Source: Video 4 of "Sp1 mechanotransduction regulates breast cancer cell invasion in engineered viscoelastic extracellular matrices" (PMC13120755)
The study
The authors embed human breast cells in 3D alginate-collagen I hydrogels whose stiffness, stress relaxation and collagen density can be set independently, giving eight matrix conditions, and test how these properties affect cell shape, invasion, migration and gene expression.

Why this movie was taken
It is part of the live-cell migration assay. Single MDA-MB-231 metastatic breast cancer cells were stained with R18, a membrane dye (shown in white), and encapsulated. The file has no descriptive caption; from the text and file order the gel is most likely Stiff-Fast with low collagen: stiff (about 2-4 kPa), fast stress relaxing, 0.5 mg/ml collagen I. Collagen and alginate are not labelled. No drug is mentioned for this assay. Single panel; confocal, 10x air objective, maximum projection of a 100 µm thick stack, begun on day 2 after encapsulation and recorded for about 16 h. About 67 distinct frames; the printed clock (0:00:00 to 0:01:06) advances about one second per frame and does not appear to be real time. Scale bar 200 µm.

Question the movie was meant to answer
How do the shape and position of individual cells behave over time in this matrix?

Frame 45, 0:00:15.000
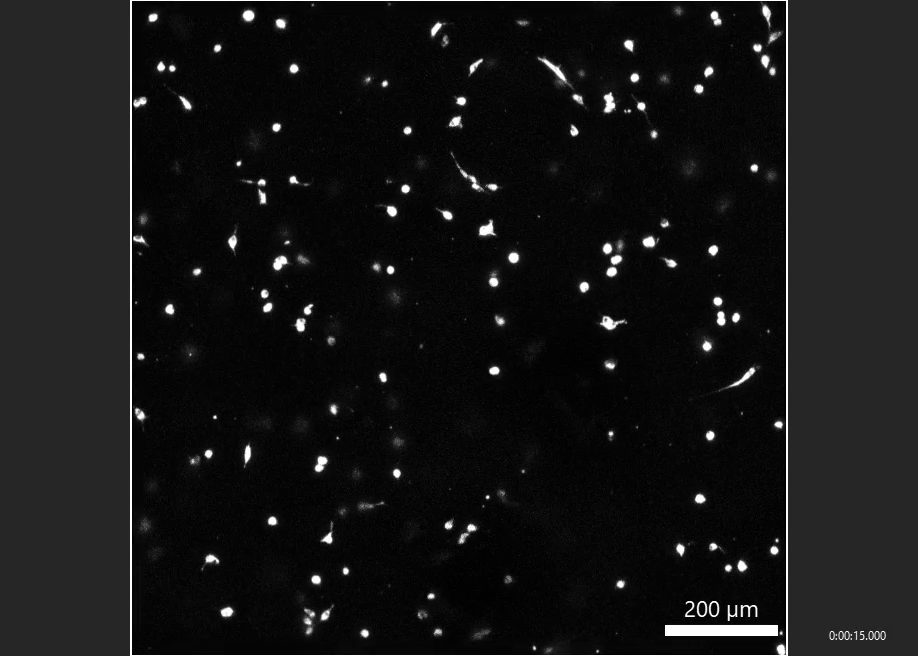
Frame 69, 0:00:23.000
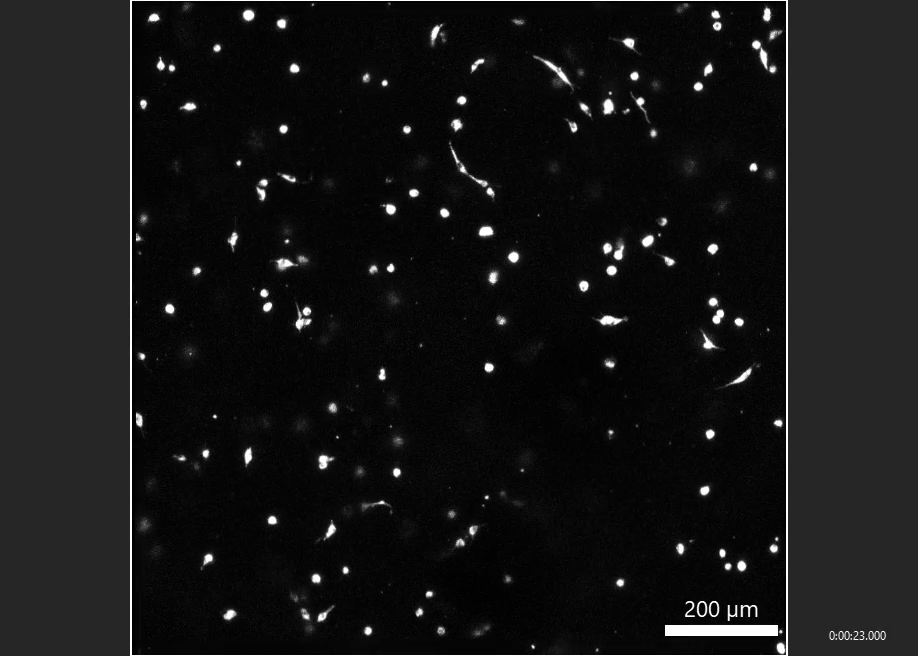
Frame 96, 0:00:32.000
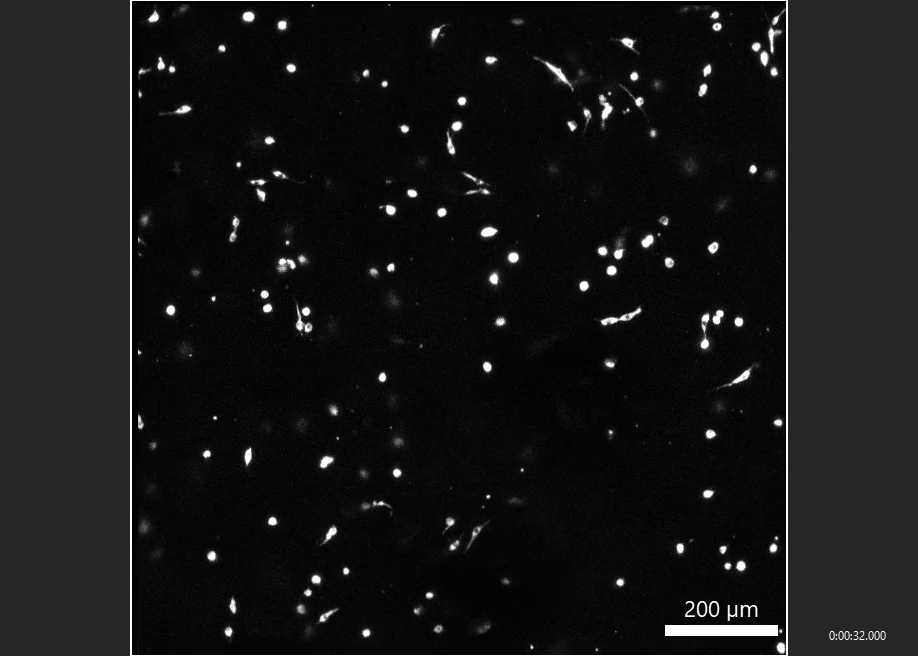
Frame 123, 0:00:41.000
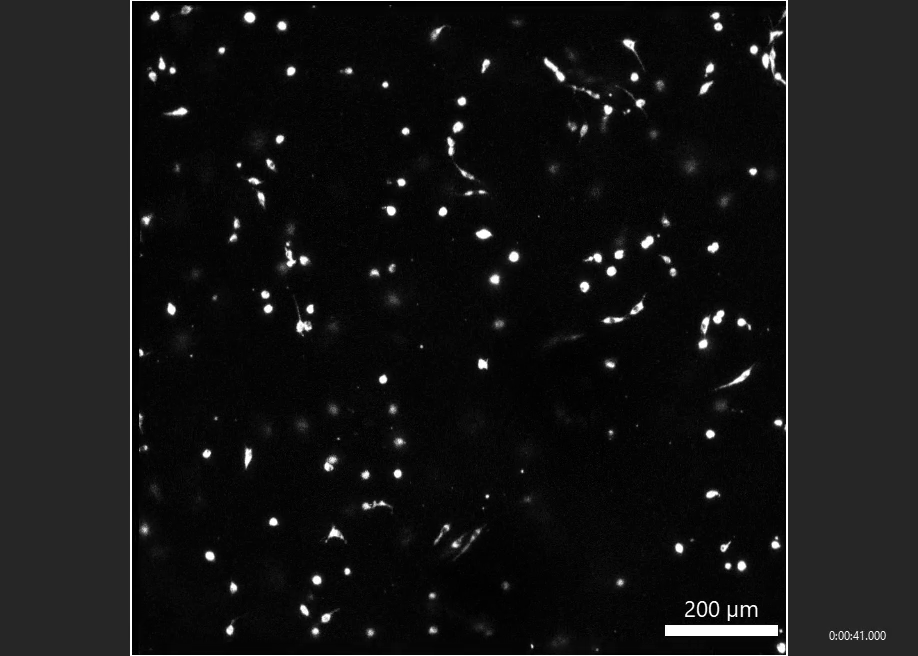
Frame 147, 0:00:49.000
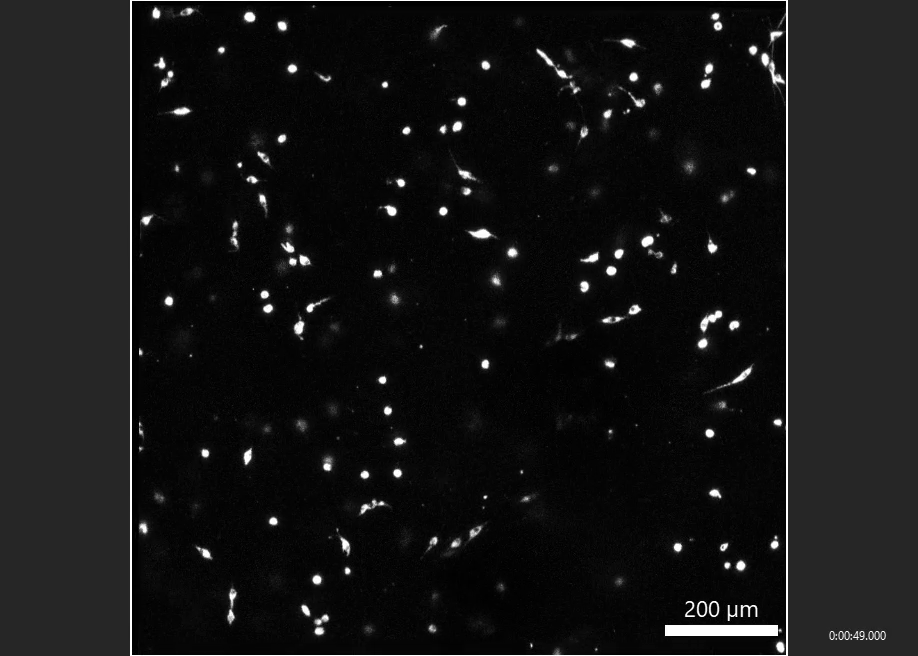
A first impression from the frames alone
Cells after probable division are often the ones that elongate, while undivided round neighbours stay round. Seen: several probable division products become elongated or lie in line, including parts of the strand, the dim vertical pair and the pair from the upper spindle. Several nearby round cells with no visible split barely change. Inference: mitotic force may open enough gel for daughters to spread, or re-spreading after mitosis may reset polarity, so division could contribute to the rising elongated share. Alternatively, already spread, healthy cells are simply the ones that also cycle; some parents were elongated before rounding, and some undivided cells elongate too.

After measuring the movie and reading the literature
Stretched cells divide and their daughters re-stretch
In one field of this gel, 10 of 11 cells that probably divided had already been stretched or branched beforehand, and their daughters were on average about as stretched as the parent, so the movie gives no clear sign that division causes the stretching.

Tests that would decide cause (a nuclear lineage marker, blocked mitosis, gel displacement) cannot be run on this movie, and one measurement leans against my reading: daughters' peak elongation tends to exceed that of matched undivided cells (6 of 8 events, +0.54, p=0.08).

The first reader saw probable daughters elongate while undivided round neighbours stay round. Of 67 distinct images, I read 11 probable divisions by eye. The four named parents do appear to divide, and all four were already spread. The lobed cell carried a tail before rounding. The fine-tailed cell withdrew its tail and split. The dim cell above it began protrusive. The long spindle rounded, split and re-formed a spindle. The strand's left part, however, is a cell drifting into focus, not visible progeny.

Across the field, 10 of 11 parents had been elongated or branched; the one round parent gave round daughters. Aspect ratio was at least 1.5 in 7 of 11 parents against 13 of 67 undivided cells (p=0.005), and the difference holds at three other thresholds. Daughters' median elongation did not rise over the parents' (5 of 11 up, p=0.83) or over matched undivided cells (5 of 9 above, p=0.36). The lobed and dim daughters did rise. Six of seven elongated parents divided within 21 degrees of their long axis; the fine-tailed cell was 48 degrees off, and less elongated parents were mixed.

Most undivided round cells stayed round at the end, 37 of 41, but not all: one beside the strand went from aspect ratio 1.05 to 3.0 with no visible split, and another balled up and re-spread undivided. Whether division feeds the field's rising elongated share is unresolved: 8 undivided cells gained and 4 lost elongation (p=0.39).

In other movies, 4 of 5 divisions fit parental shape; one Video 2 parent, round for hours, gave elongated daughters.

So the contrast is seen, and prior shape is the likelier reason in this field (0.75); a mitotic contribution is neither shown nor excluded. Round pairs may also be missed. The paper's text, Figs 2, 3 and 5 and supplement legends report no lineage or division shape. The biology is familiar: long axis and protruded shape govern division of this line in collagen, and daughters re-spread into the mother's footprint in 2D.

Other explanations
1. Mitotic force opens the gel, or mitosis resets polarity. For: lobed and dim daughters rise; peak-AR comparison +0.54, 6/8, p=0.08; the Video 2 round parent. Against: no median gain, round parents in main, 3 and 8 (1 each) give compact daughters, at least one undivided round cell elongates just as far. Not excluded with n=11. About 0.15.

2. Segmentation, focus or touching neighbours create the whole pattern. For: 6 of 13 apparent undivided gainers were artefacts; the strand includes an incoming cell. Against: several divisions show rounding, cleavage and re-elongation. About 0.05.

3. Detection bias: daughters that move apart and stretch are easier to find than round pairs. For: detection needs separable objects; round doublets could be missed, which would inflate both the prior-shape and daughter-shape patterns. Against: one round doublet was found in main and round splits in Videos 3 and 8. Not measurable here; about 0.05 as the sole cause.

The rising elongated share is a separate, unresolved question: objects with AR>1.8 go 0.20 to 0.28; cleaned undivided cells 13 to 17 of 67, 8 gain and 4 lose, p=0.39.

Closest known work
Nearest: PMC4872764 (opened in passages): MDA-MB-231 and HT1080 in 3D collagen; long axis predicts division axis; elongated division scales with protruded interphase morphology across cell types. Same cell line and rule; differs in collagen gel, H2B marker. Left as new here: only a comparison of daughters with undivided cells of matched shape, in alginate-collagen, n=11.

PMC7614879 (opened in passages): daughters re-spread into the mother's footprint along retraction fibres; Ras weakens this. Same principle, 2D MCF10A.

PMC7887597 (opened in passages): mitotic cells push collagen whether round or spread beforehand, citing the same in alginate. Supports rival 1's plausibility; lasting daughter elongation was not in the passages read.

PMC3382600: search result only.

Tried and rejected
Automatic split detection alone: 34 candidates in main, many only touching cells parting, so events were judged by eye, not blind. Raw undivided change of 13 gains vs 4 losses (p=0.049) fell to 8 vs 4 (p=0.39) after removing 6 artefactual gainers; that cleaning looked only at gainers, so I repeated it with one rule for all tracks: 8 vs 4, p=0.39. Tracks 37 and 117 start in one cluster and could be sisters. The first matched test gave +0.03, p=0.97, but used few matches; the repeat gave +0.07, p=0.36 by median and +0.54, p=0.08 by peak. AR under-reads branched cells. "Along the parent's axis" was narrowed after measuring: 6/7 elongated parents within 21 degrees, fine-tailed 48, whole set mixed; six of 11 axes came from the blob shape, not separated daughters.

